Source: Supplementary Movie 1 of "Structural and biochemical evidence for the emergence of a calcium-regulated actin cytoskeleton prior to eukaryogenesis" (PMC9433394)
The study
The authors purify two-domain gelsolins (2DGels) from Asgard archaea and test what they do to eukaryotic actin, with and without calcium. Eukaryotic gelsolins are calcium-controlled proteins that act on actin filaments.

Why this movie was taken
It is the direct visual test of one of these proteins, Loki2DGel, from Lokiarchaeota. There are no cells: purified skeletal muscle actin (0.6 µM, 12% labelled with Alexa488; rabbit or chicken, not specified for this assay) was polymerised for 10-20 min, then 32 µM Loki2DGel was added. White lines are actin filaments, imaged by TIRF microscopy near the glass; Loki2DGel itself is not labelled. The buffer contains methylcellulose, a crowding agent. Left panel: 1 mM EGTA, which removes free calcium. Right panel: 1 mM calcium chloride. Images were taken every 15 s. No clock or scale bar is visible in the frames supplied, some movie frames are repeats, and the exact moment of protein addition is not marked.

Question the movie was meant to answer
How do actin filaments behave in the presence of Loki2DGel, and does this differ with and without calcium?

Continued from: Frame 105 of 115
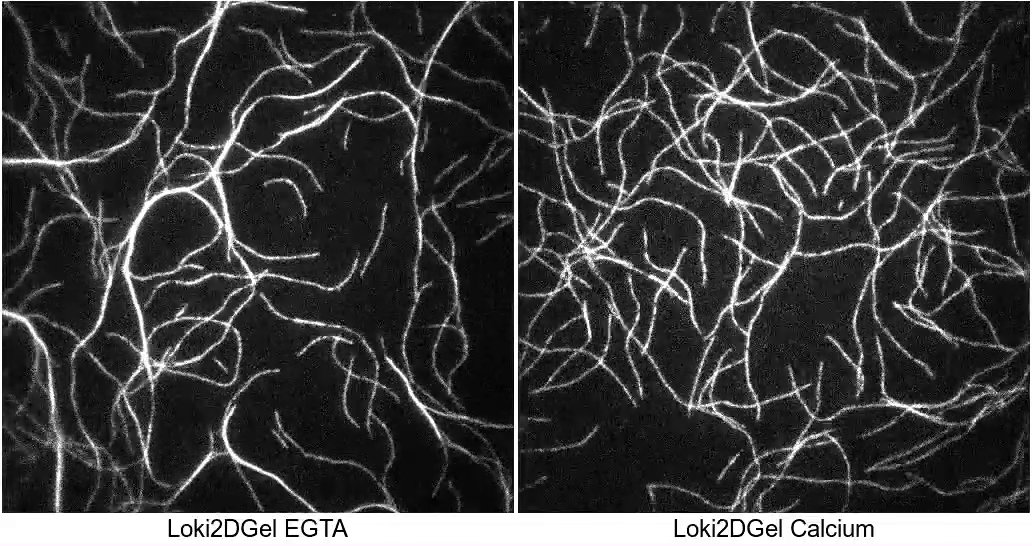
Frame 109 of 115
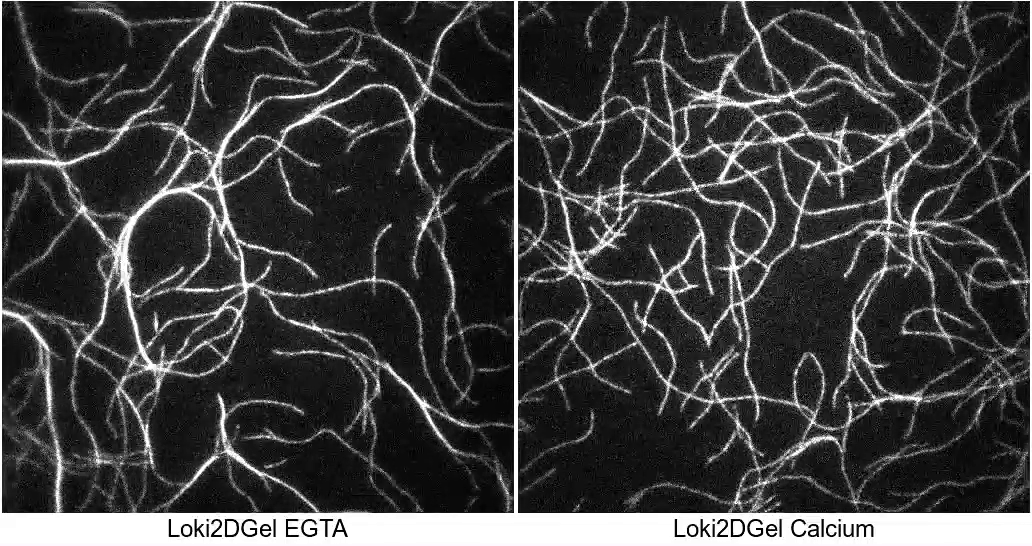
The EGTA core holds while several of its thinner contacts change partners, and the calcium filaments move their gathering point from one node to another. In EGTA, the arm that had touched the descending cable pulls off it by a narrow gap and nears it again, while its tail still reaches the strands below; contact between the two cables is therefore brief, although the ring stays nearly closed. The descending cable runs smoothly into the compact junction below. An arm from that junction rejoins the lower-right cable, and the arched strand's inner end meets the upper stem again. Outside the core, the long descending path at right opens a gap. At the lower-centre junction, a thin filament that had lain along the upper arm and extended beyond it peels sideways while the thick arm stays whole, so filaments are letting go there rather than breaking.

In calcium, the central star I described as surviving first compacts into a thick short strand, then disperses. The strand bridging to its right detaches from the nearby Y and ends just short of it. A star at right sharpens and lasts as its arms pivot, and two filaments below it draw together.

Reversible crosslinking by Loki2DGel, weaker in calcium, still fits, with crowding possible; there is no severing burst or clear growth.

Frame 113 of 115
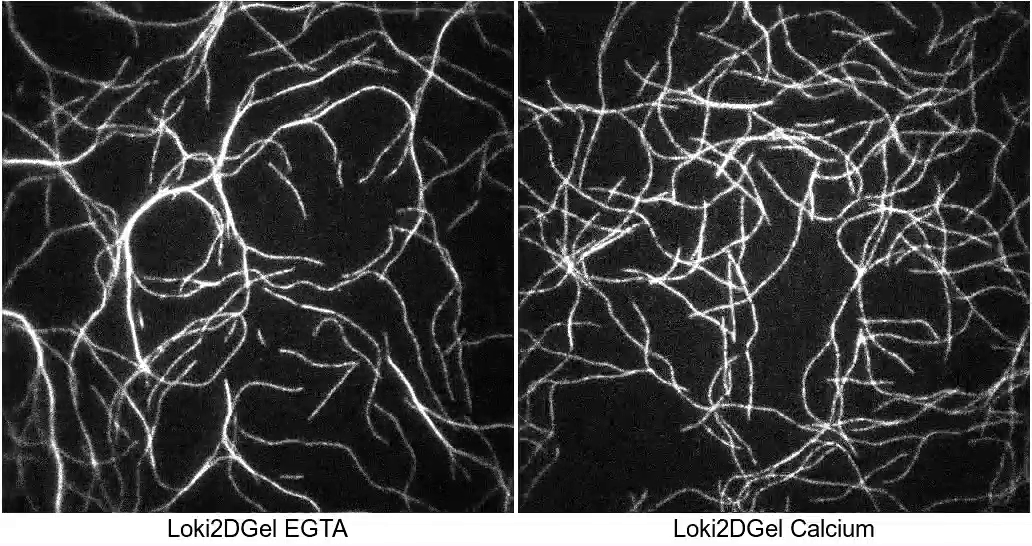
The EGTA network ends this interval with its thick core unchanged and its margins still exchanging contacts. The descending and left-edge cables hold, but the flexible central arm hangs apart from the descending cable for most of the interval, its tip meeting strands below, and only nears it again at the end. The arched strand merges with its descending neighbour into a smooth shared path, whose lower part curls back toward the core. The arm from the compact junction, however, separates again from the lower-right cable, so that link remains reversible.

In calcium, the right-hand star I called lasting spreads out. The paired filaments below it bow apart, then cross at one bright point, turning side-by-side contact into a pivot. Higher up, several filaments gather into a bright arched bundle, while the left-edge cluster tightens into a star. Calcium therefore does not prevent bundling, but few contacts mature into fixed cables.

A long central calcium filament repeatedly bends and straightens without parting, which argues against strong severing here. Loki2DGel crosslinking that is more stable in EGTA still fits, though crowding and filament density remain alternatives.

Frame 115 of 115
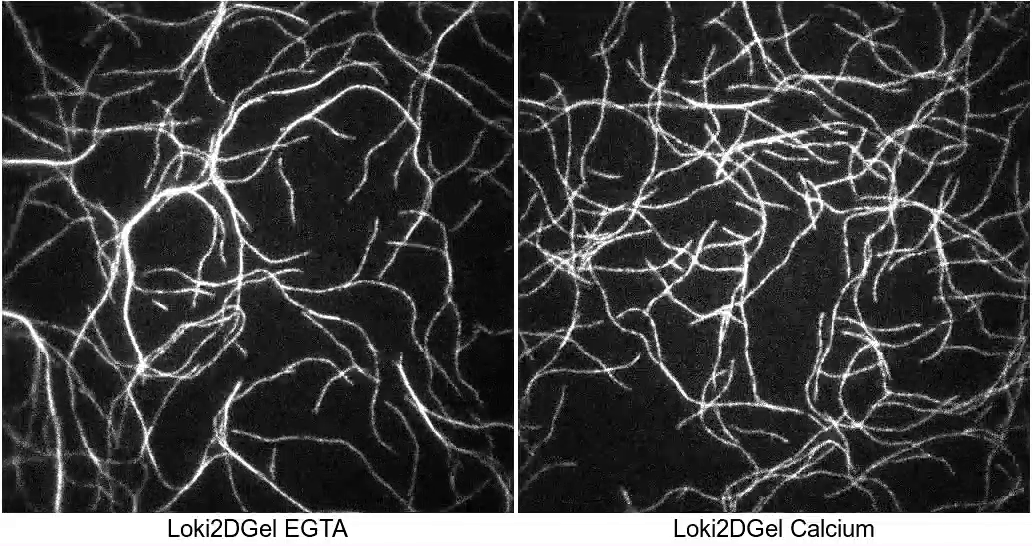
The system ends as it has behaved for most of the movie: in EGTA a fixed bundled core with exchanging margins, in calcium a mobile mesh. In EGTA the descending and left-edge cables hold, the flexible central arm swings away from the descending cable while its tip crosses the strands below, the arched strand stays joined to its descending neighbour, and strands from the core line up with filaments to the right in a longer path.

In calcium, the bright arched bundle flattens and its far end fans into separate filaments while its near end stays a node. The left-edge star loosens, and filaments near the former right-hand star now run roughly parallel. The long central filament straightens again, unbroken.

Overall, filaments persist in both conditions, with slow early fragmentation but no severing burst, and lasting cables form mainly in EGTA. Visible filament length near the glass has nearly doubled in calcium since frame 1 and risen by more than a third in EGTA, so actin accumulates there by arrival, annealing, growth or a mixture. Loki2DGel crosslinking that calcium weakens would explain the different organisation, but without a protein-free control, crowding and filament density remain alternatives. Sparse, slow elongation cannot separate capping or sequestration from monomer depletion.

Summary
Purified actin filaments, held near the glass by methylcellulose, bend, slide and touch. In EGTA, contacts zip into lasting cables; in calcium, they mostly stay brief. The movie holds 81 distinct images, so at 15 s each it covers about 20 min.

At frame 1 both populations are mainly long single filaments. By frame 16 (about 3 min) some have broken in both conditions, clearest at a sharp bend in calcium, while two EGTA cables have formed. From frames 28 to 52 (about 5-9 min) the EGTA cables join at Y-shaped junctions and become nearly immobile. Later their margins dock and release: a strand from the top edge holds the core for under a minute (frames 65-68), and an arm touches a neighbouring cable around frame 105 (about 18 min) but is apart again by frame 108. Filaments accumulate near the glass, by about 90% in total visible length in calcium and nearly 40% in EGTA. The calcium filaments form a mesh with nodes and short bundles that repeatedly dissolve. Neither condition shows a severing burst. Loki2DGel crosslinking that is weaker in calcium probably explains the contrast.

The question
The movie answers this partly. Filaments survive in both conditions, but their organisation differs: EGTA filaments build thick, persistent cables (frames 28, 52, 82, 115), whereas calcium filaments form a mobile mesh of thinner, mostly reversible contacts (frames 52, 82, 101, 115). The brightest filament sites are still bright 75 s later about half the time in EGTA and a fifth of the time in calcium. Their share of filament length begins equal (about 7%) and rises to about 16% in EGTA but only about 10% in calcium. Thus calcium does not abolish association, but it goes with much less stable bundling. The difference in persistence is present from the first minutes, so anchoring in that field may contribute.

The movie does not show calcium-triggered, gelsolin-like severing: early breaks occur in both conditions (frame 16), and a long calcium filament bends repeatedly without parting (frames 109-115). In the companion MKD1-2DGel movie, calcium filaments vanish within about a minute, which shows what a strong effect looks like; its EGTA filaments keep moving, with few bright sites lasting 75 s. Slow severing could be hidden by mixing, and capping and monomer sequestration are not resolved. Without a protein-free control or marked addition, Loki2DGel cannot be firmly assigned as the cause; methylcellulose alone bundles more concentrated actin at 0.2% or above (PMC2443286).

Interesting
First, calcium filaments often meet in stars whose arms pivot, and some stars interconvert with short bundles (frames 105-109). This could mean flexible, low-affinity crosslinks, perhaps from Loki2DGel with two filament-binding sites or self-association. Confidence is moderate for the pivoting and low for the mechanism. Labelled Loki2DGel, single-domain mutants and low-speed pelleting without methylcellulose would test it.

Second, more filament accumulates near the glass, especially in calcium (frames 1 and 115). One isolated calcium filament lengthens by roughly 15% in the first two minutes or so, while a short neighbour does not (frames 1-16), so ends may differ in whether they can grow. Recruitment from solution, annealing or slow growth could explain the later rise. I am confident of the increase but not of its cause. Two-colour filaments and end tracking, with and without protein, would separate these.

Third, EGTA cables stay fixed while contacts at their edges release and rebind (frames 52-115), suggesting that many weak links add up to stability. Confidence is moderate; surface sticking is an alternative. Diluting Loki2DGel or adding calcium to formed cables would test reversibility.

